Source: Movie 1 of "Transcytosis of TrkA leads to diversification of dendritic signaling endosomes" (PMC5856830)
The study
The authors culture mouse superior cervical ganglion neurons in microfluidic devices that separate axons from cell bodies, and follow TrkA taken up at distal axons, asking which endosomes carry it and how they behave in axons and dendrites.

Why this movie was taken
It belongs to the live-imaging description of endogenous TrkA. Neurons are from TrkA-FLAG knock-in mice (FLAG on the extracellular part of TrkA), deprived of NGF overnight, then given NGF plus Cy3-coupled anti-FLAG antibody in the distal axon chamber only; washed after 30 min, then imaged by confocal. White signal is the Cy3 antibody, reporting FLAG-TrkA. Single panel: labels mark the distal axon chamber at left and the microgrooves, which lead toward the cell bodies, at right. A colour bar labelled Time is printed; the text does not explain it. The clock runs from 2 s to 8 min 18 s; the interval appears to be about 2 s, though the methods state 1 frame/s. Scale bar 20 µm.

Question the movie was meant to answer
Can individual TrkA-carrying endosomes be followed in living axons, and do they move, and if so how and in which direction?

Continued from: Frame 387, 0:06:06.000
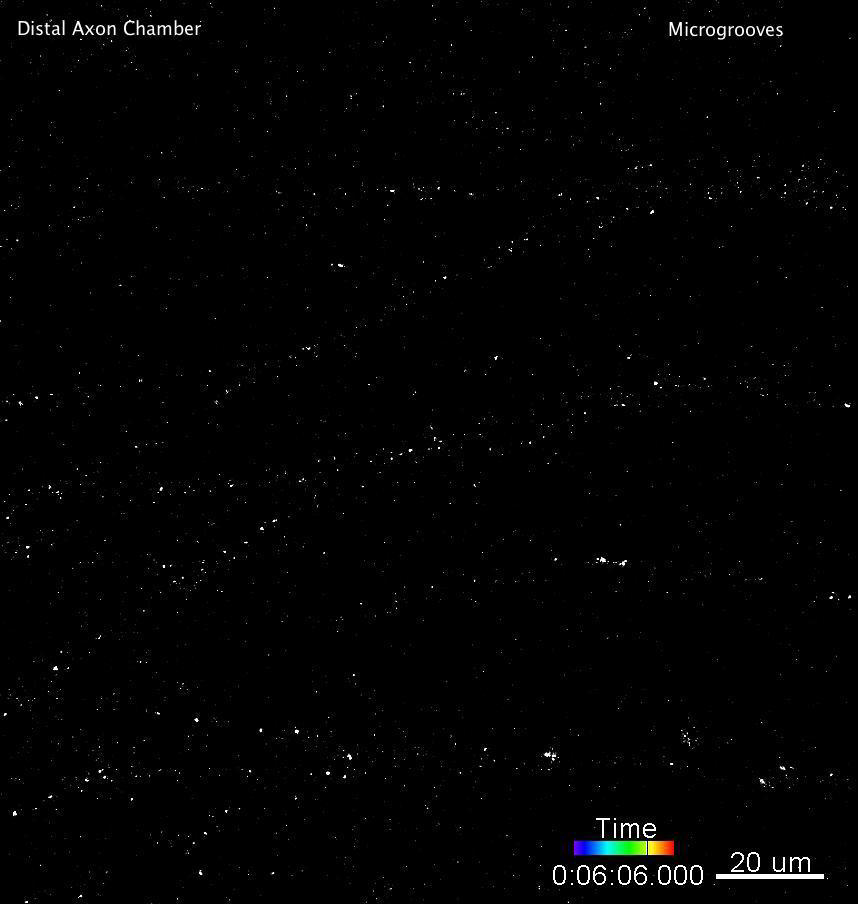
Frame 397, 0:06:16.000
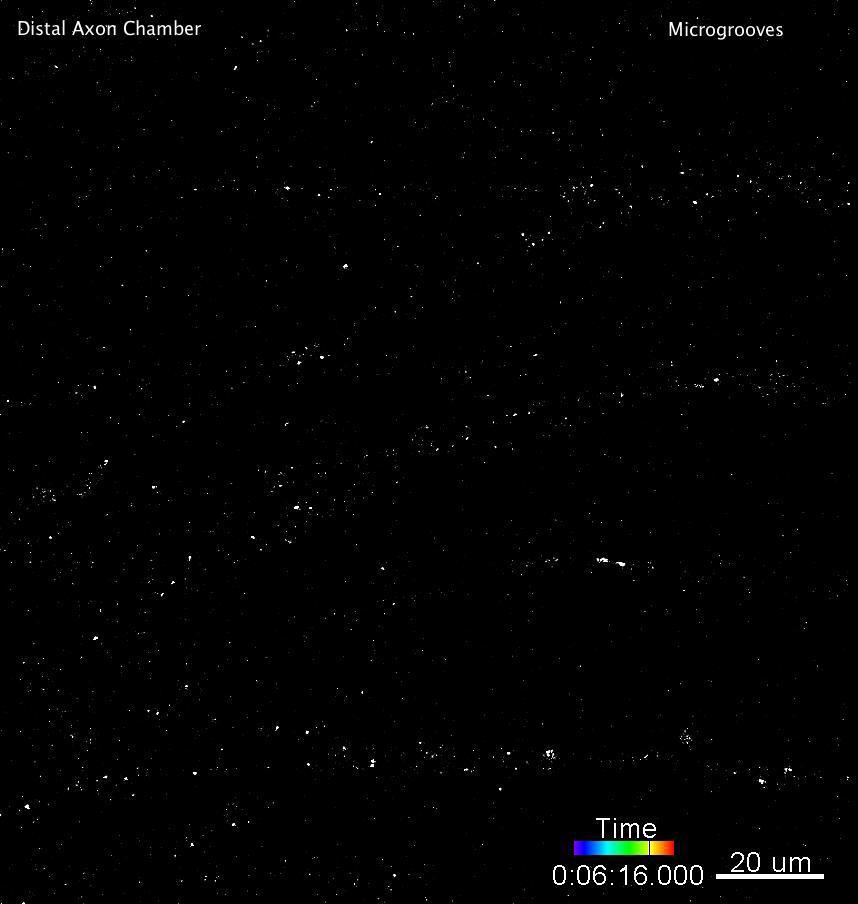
Distal axons carry TrkA endosomes that differ in speed and also change speed while moving. Near the distal edge, a bright punctum can be followed at nearly every step as it heads toward the grooves at roughly 0.5 µm/s until about 6:11, then speeds up to nearly 2 µm/s by 6:16, covering about 9 µm. Acceleration within a run could mean more dyneins engaging, kinesin letting go or an obstacle clearing, so not every change need be an abrupt restart.

Nearby, another punctum only creeps, at about 0.25 µm/s. On the curved path a close pair advances in steps, holding around 6:08-6:09 and again after 6:13. One on the lower axon moves about 1 µm by 6:09, then stalls.

Nearer the grooves, bright carriers on the upper and central axons average about 0.8 and 1.1 µm/s, so rapid transport is not confined to the distal end. The fast anterograde carrier on the upper axon covers another 19 µm toward the distal end, still near 2 µm/s, and at about 6:14 goes by a parked punctum that does not move. Separate tracks, or neighbouring axons in the bundle, would allow this. The persistent groove-side clusters hold their places.

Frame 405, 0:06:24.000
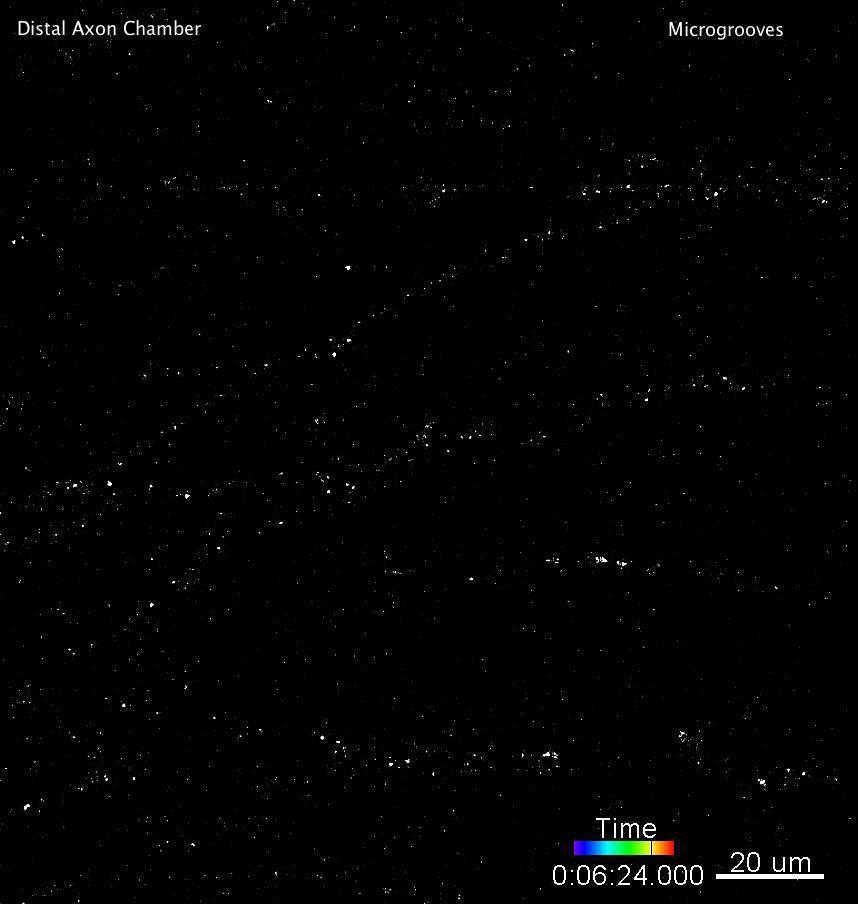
Axons again let TrkA carriers meet without merging. On the lower axon, a trailing punctum closes on a slower one from about 5 µm to 1 µm by 6:20, at nearly 2 µm/s; by 6:24 two puncta are again 3 µm apart, farther along. The smoothest match is overtaking, with the fast carrier slowing as it passes, but they could have swapped speeds. Renewed separation argues against stable fusion and probably reflects separate microtubules or motor teams.

Near the distal edge, another bright punctum sustains about 1.5 µm/s over 12 µm, with a brief slowing near 6:20. At the base of the curved path, one holds from 6:19 to 6:21, then advances about 2.5 µm.

The anterograde carrier on the upper axon speeds up to about 2.7 µm/s, faster than the retrograde carriers followed here, and is lost among faint puncta after about 6:21.

At the far distal end, a carrier arrives behind a stationary punctum and is indistinguishable from it by 6:24; overlap, docking and fusion remain possible. Near the grooves a carrier reaches the first member of the persistent row and stops beside it, so that cluster can gain label from transport. The other clusters stay put.

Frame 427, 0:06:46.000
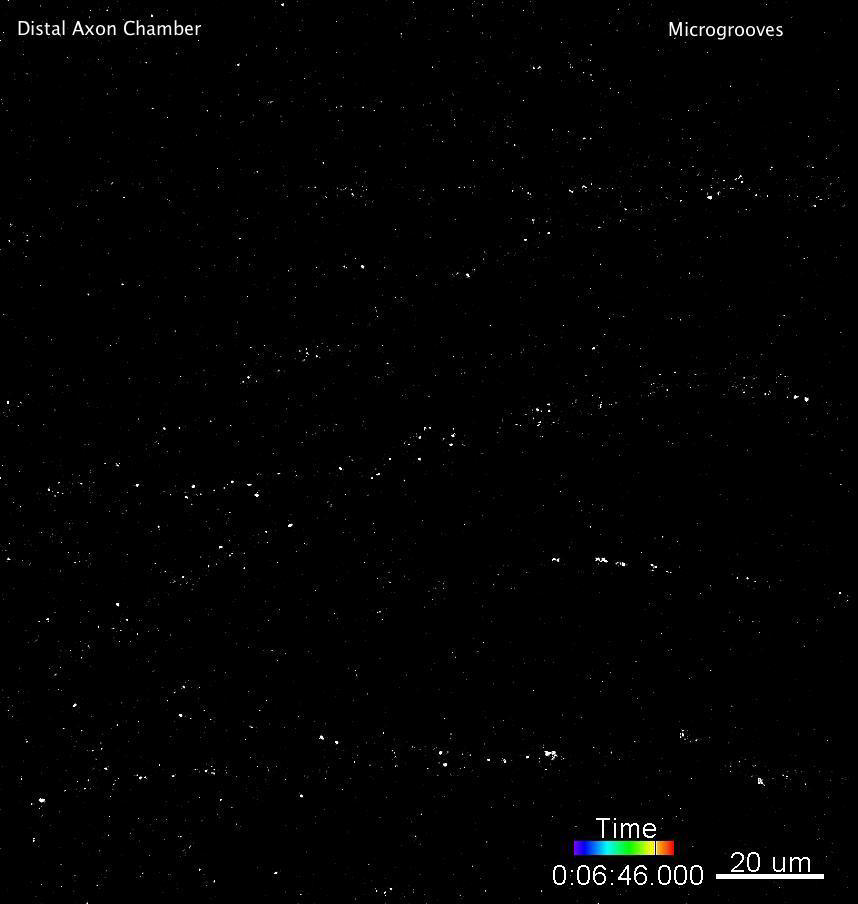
Axons let a moving TrkA carrier pass a parked one, now with a clear reference point. On the curved distal path, one punctum keeps its position from 6:24 onward. A second comes up behind at about 1.6 µm/s, draws level at about 6:36, appears ahead after 6:40 and runs on at roughly 1.5 µm/s, while a punctum remains at the parking site at 6:46. A swap of roles is still possible, but lasting fusion is not. Separate microtubules probably let them pass.

On the neighbouring path, another provisionally matched carrier follows a bend for about 21 µm from 6:28, averaging 1.2 µm/s.

Slow carriers persist too. The bright punctum near the far distal end creeps about 3 µm in 22 s. One above the upper diagonal axon holds until about 6:39, then moves some 2.5 µm toward the grooves, leaving a dimmer punctum behind, so at least two had been parked there.

A minority still moves outward. On a side path joining the upper diagonal axon, a punctum that set out earlier from near the junction moves about 11 µm toward the distal end, near 0.5 µm/s. The groove-side clusters stay put; the first member of the row is brighter since a carrier joined it.

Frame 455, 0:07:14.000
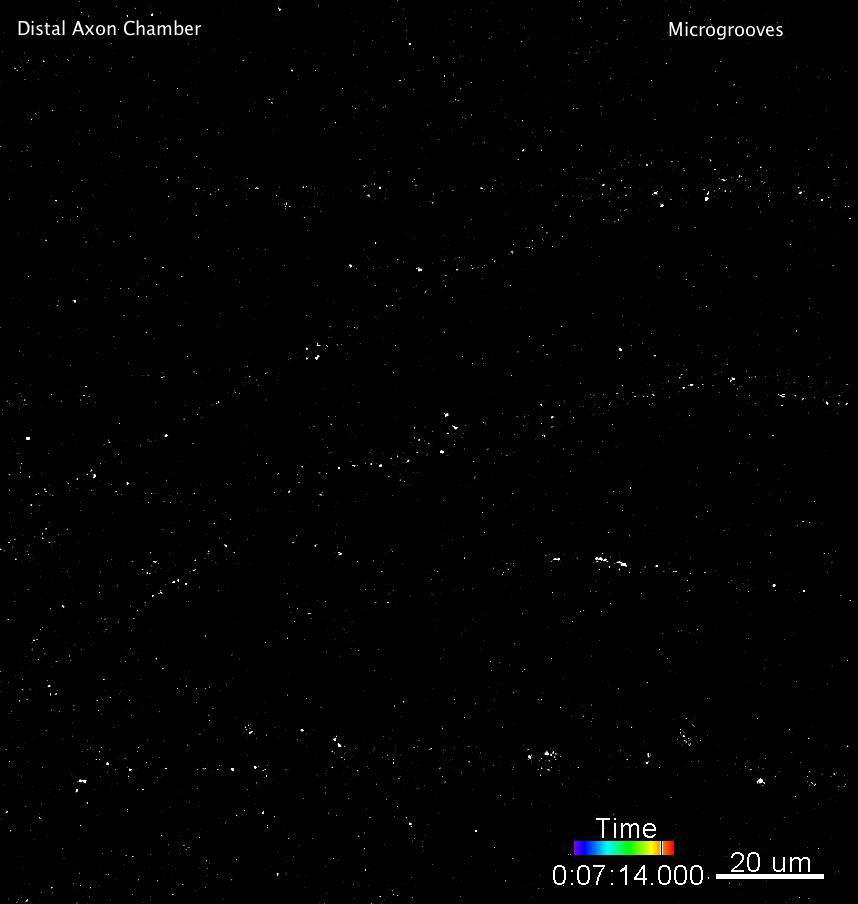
Axons keep slow TrkA carriers moving persistently, so creeping is a working transport state as well as a prelude to fast runs. The punctum above the upper diagonal axon, recently restarted, advances steadily, about 10 µm toward the grooves at 0.4 µm/s. The bright far-distal punctum also continues, covering some 8 µm, fastest near 0.5 µm/s from 6:51 to 7:00, then almost pausing. Few engaged dyneins or frequent brief stalls could produce either pattern. By contrast, one on the curved path provisionally speeds up from 0.4 to about 1.2 µm/s after 6:51 and covers roughly 19 µm by 7:05.

On the lower axon, a carrier closes about 6 µm on a parked one and is indistinguishable from it at 7:09. By 7:14 a close pair lies about 2 µm farther on, so the encounter probably did not end in fusion; they may have restarted together.

A punctum midway along the curved path and another near the upper groove entrance hold position throughout. Two puncta creep outward instead: the one on the side path of the upper diagonal axon gains only 4-5 µm, with a long pause, and one distal to the central bundle moves a few micrometres at about 0.1 µm/s. Creep this slow could be weak kinesin drive or local axon movement. The main groove-side clusters persist.

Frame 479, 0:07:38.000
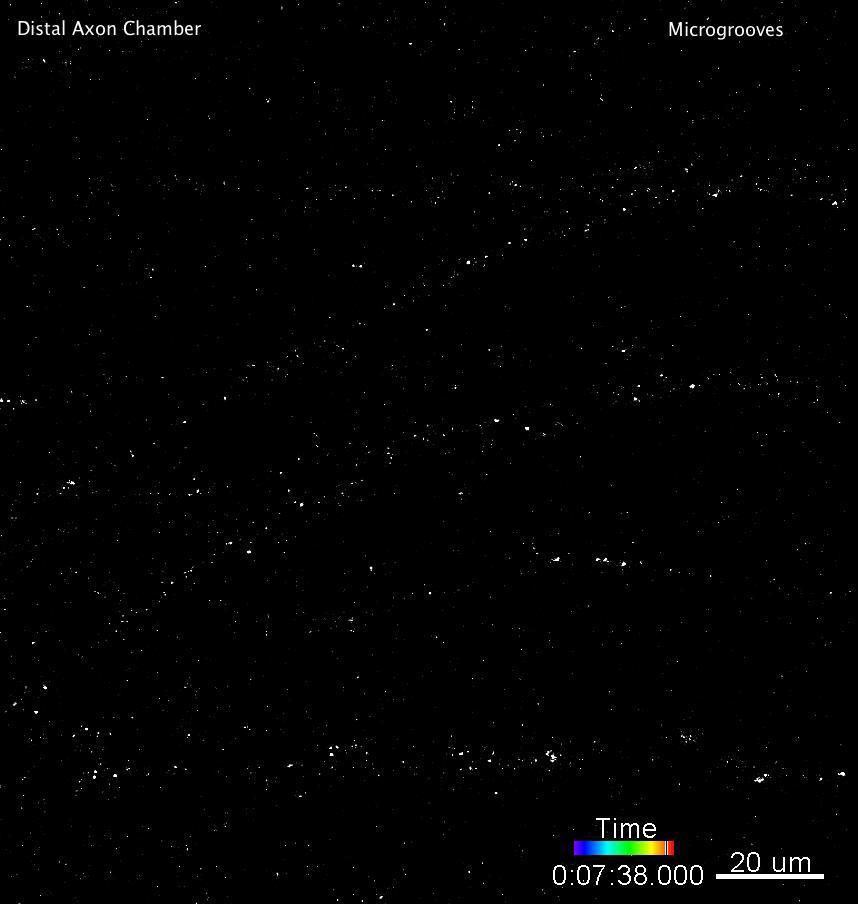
Axons keep the slow and fast modes of TrkA transport side by side. The punctum above the upper diagonal axon maintains its slow pace, gaining about 9 µm toward the grooves at nearly 0.4 µm/s. That steadiness over almost a minute fits weak but continuous dynein engagement, or very brief stalls. On the central axon, two neighbours separate: one provisionally covers 14 µm by 7:26, near 1.2 µm/s, while the other slows after 7:18. On the curved path, a punctum advances about 7 µm between 7:34 and 7:38, leaving others behind.

The far-distal creeping punctum resolves into two after about 7:20. One leads, reaching about 6 µm from its starting point by 7:38; the other trails. Two overlapping carriers that were never fused is the simplest reading, though fission is possible. New puncta appear at the distal margin by 7:38, so supply probably continues.

On the lower axon, a carrier moves away from a persistent groove-side cluster, deeper into the grooves, about 5 µm from 7:34 to 7:38. Whether it passed the cluster or left it is unclear, but transport continues beyond that site. On the upper diagonal axon near the grooves, one punctum runs the other way, about 8 µm outward from 7:30 at nearly 1 µm/s. The main clusters persist.

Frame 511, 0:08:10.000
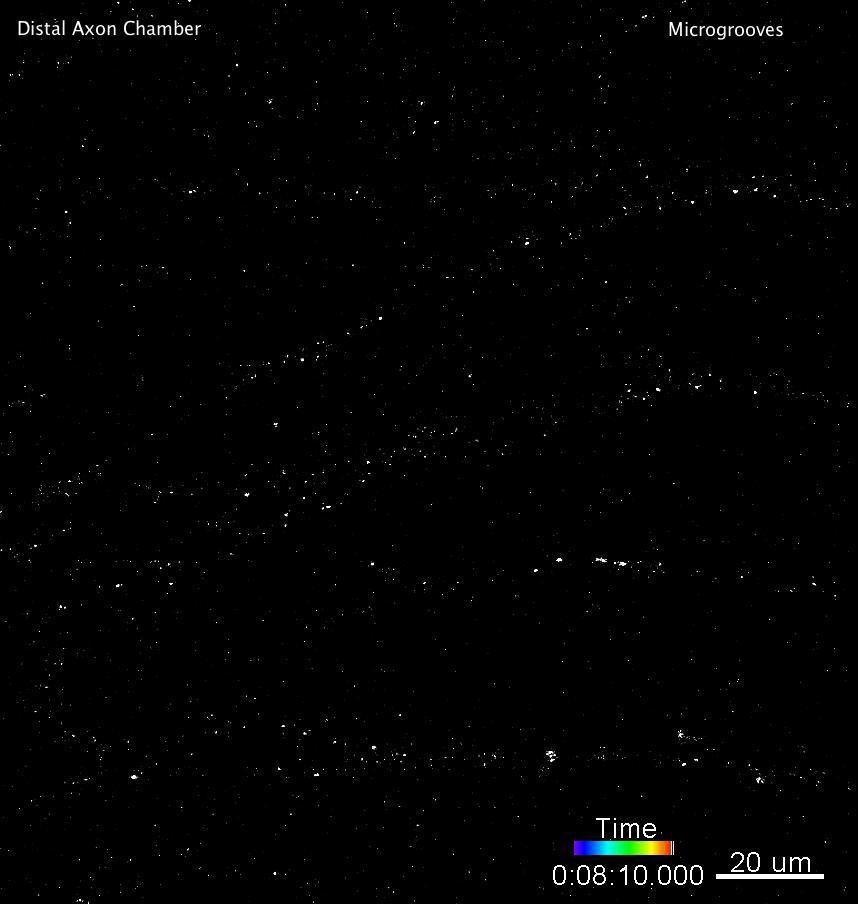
Axons keep running independent TrkA carriers at different speeds, most toward the cell bodies. On the branch leading to a persistent groove-side row, one carrier can be matched from 7:54 to 8:10. It covers about 13 µm, easing from roughly 0.9 to 0.7 µm/s without stopping, as expected for an endosome whose dynein stays engaged. On the curved distal path, another covers about 17 µm in the same 16 s, near 1.1 µm/s despite a hold at about 7:59. Ahead of it, the punctum parked on this path for over a minute restarts at about 7:40, moves some 11 µm toward the grooves by 7:58 and parks again, so even a long stop is reversible.

On the upper diagonal axon, a punctum closer to the grooves gains only 3-4 µm between 7:59 and 8:10. Fast and slow transport thus coexist within one field, which points to motor state or local track rather than a change in the whole culture.

At 8:04 a punctum on the distal flank of the brightest groove-side signals sets off away from the grooves, passing the row's first member by about 8:08 and running on at some 1.5 µm/s, probably kinesin-driven. The main clusters persist; the row's first member now holds about twice its early signal, after a carrier joined it. New label still occupies the distal axons.

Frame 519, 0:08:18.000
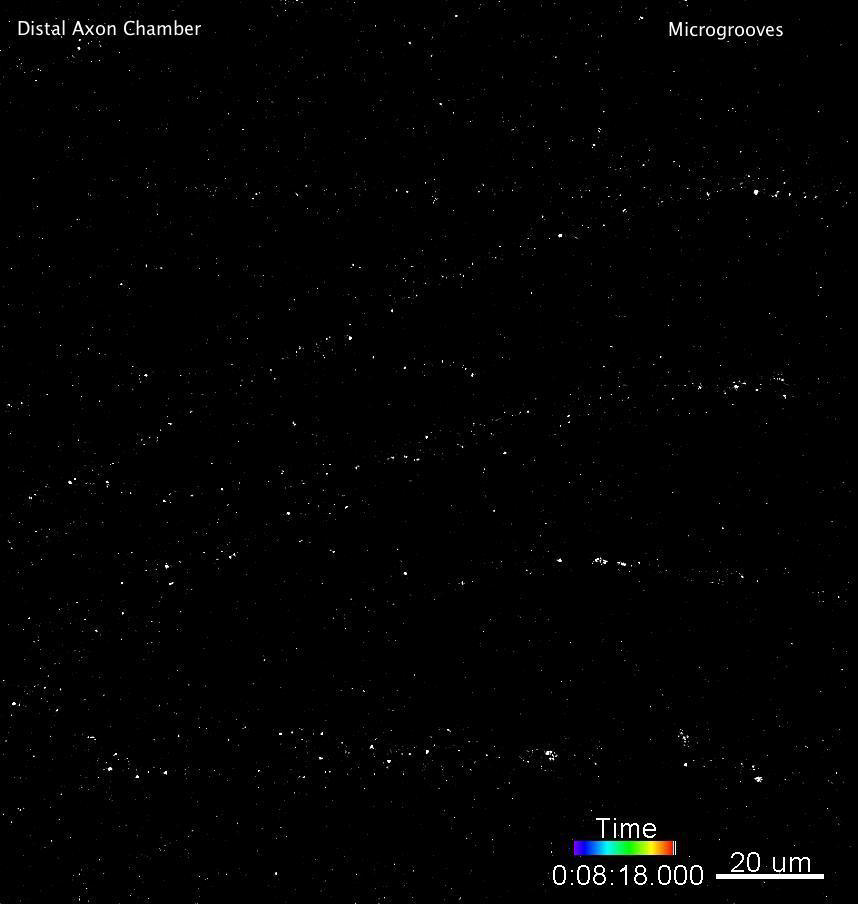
Axons are still carrying TrkA in both directions as the recording ends, mostly toward the cell bodies. On the upper diagonal axon, a punctum, probably the one that had only crept, now advances in small steps for about 6 µm at 0.8 µm/s, as if more dynein had engaged. On the central axon, a bright group shifts roughly 13 µm deeper toward the grooves, although its members cannot be matched one by one. By contrast, a punctum on the curved distal path stays parked. The carrier approaching the groove-side row is still more than 20 µm short of it. The anterograde punctum that came past the row covers another 14 µm or so outward at about 1.5 µm/s, so the two run toward each other along the same axon.

Over eight minutes, individual carriers could be followed, at least provisionally, between pauses and runs of about 0.2-2 µm/s. The great majority are retrograde, which supports motor-driven endosomes, probably dynein-pulled; a minority are anterograde, including runs at 1.5-2.7 µm/s that fit kinesin. The persistent clusters remain ambiguous, and the movie does not show endosome identity, signalling or arrival at the somata.

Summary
Sympathetic axons take up NGF-bound TrkA at their distal ends and carry it toward the cell bodies. Other work shows that dynein moves such endosomes along microtubules (PMC5811214); no motor is labelled here. At 0:02, FLAG-TrkA was already in puncta lined up along axons. By 1:04 many were running toward the microgrooves, others stayed parked, and one in the central bundle was moving away. From 2:02 to 4:26, carriers paused, restarted, advanced in steps and in one case reversed, and two long-parked sites on the central and upper diagonal axons emptied, so mobile and stationary are largely interchangeable states. Speeds were mostly about 0.2 to 2 µm/s. Between 5:25 and 6:46, carriers met and separated again, most simply by overtaking, which suggests separate tracks or motor teams. From 5:26 to about 6:21 one punctum ran about 100 µm outward along the upper axon. Some carriers crept at 0.4 µm/s while neighbours ran faster. New puncta kept entering from farther out to the end, so supply outlasted antibody washout. Several clusters near the grooves persisted; traffic passed them, and one member of a row roughly doubled its signal after a carrier joined it.

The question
The movie answers it well on movement and direction. Individual TrkA puncta can be followed in living axons at one-second steps, and many move in a directed way, with pauses, restarts and speed changes. About nineteen in twenty sustained movements head for the microgrooves, typically near 1 µm/s; the rest go outward. The slow, stepwise upper distal punctum, followed for nearly eight minutes, shows stop-and-go best; 2:22-3:04 shows a fast retrograde run past a groove-side cluster, and 5:26-6:21 the clearest anterograde run. Where puncta cross in a bundle, identities remain provisional. The label cannot prove that every punctum is an endosome, and arrival at cell bodies lies outside the field.

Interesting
1. Fast anterograde runs carry label that was taken up distally: about 100 µm at 1.9 µm/s (5:26-6:21) and 20 µm at 1.5 µm/s (8:04-8:18). They could be retrograde endosomes that turned around deeper in the grooves, or a separate recycling route. NGF vesicles moving anterogradely after NGF was given to axon tips are known in sensory neurons (PMC4735336). Very sure of the movement, not the cause. Label kinesin and Rab11 and image the grooves at the same time.

2. The lowest groove-side cluster slides steadily about 5 µm away from the grooves over the movie, at no more than 0.02 µm/s, while a neighbouring cluster barely moves and the field does not drift. Local axon sliding is more likely than motor transport at that speed. Fairly sure of the shift; image with an axon membrane marker.

3. A bright spot on the upper diagonal axon holds one site for four minutes and then loses most of its signal from about 4:00; one on the central axon empties between 2:40 and 4:02, its parts moving outward. These may be parked groups of carriers released one by one. Sure they vacated, unsure why. Photoconvert them, and label microtubules and mitochondria.

4. Slow creeping at 0.4 µm/s persists beside fast runs. It may reflect fewer engaged dyneins, kinesin opposition or a different endosome type. Sure of the speeds, not the cause. Image with Rab5 or Rab7 markers and partial dynein inhibition.

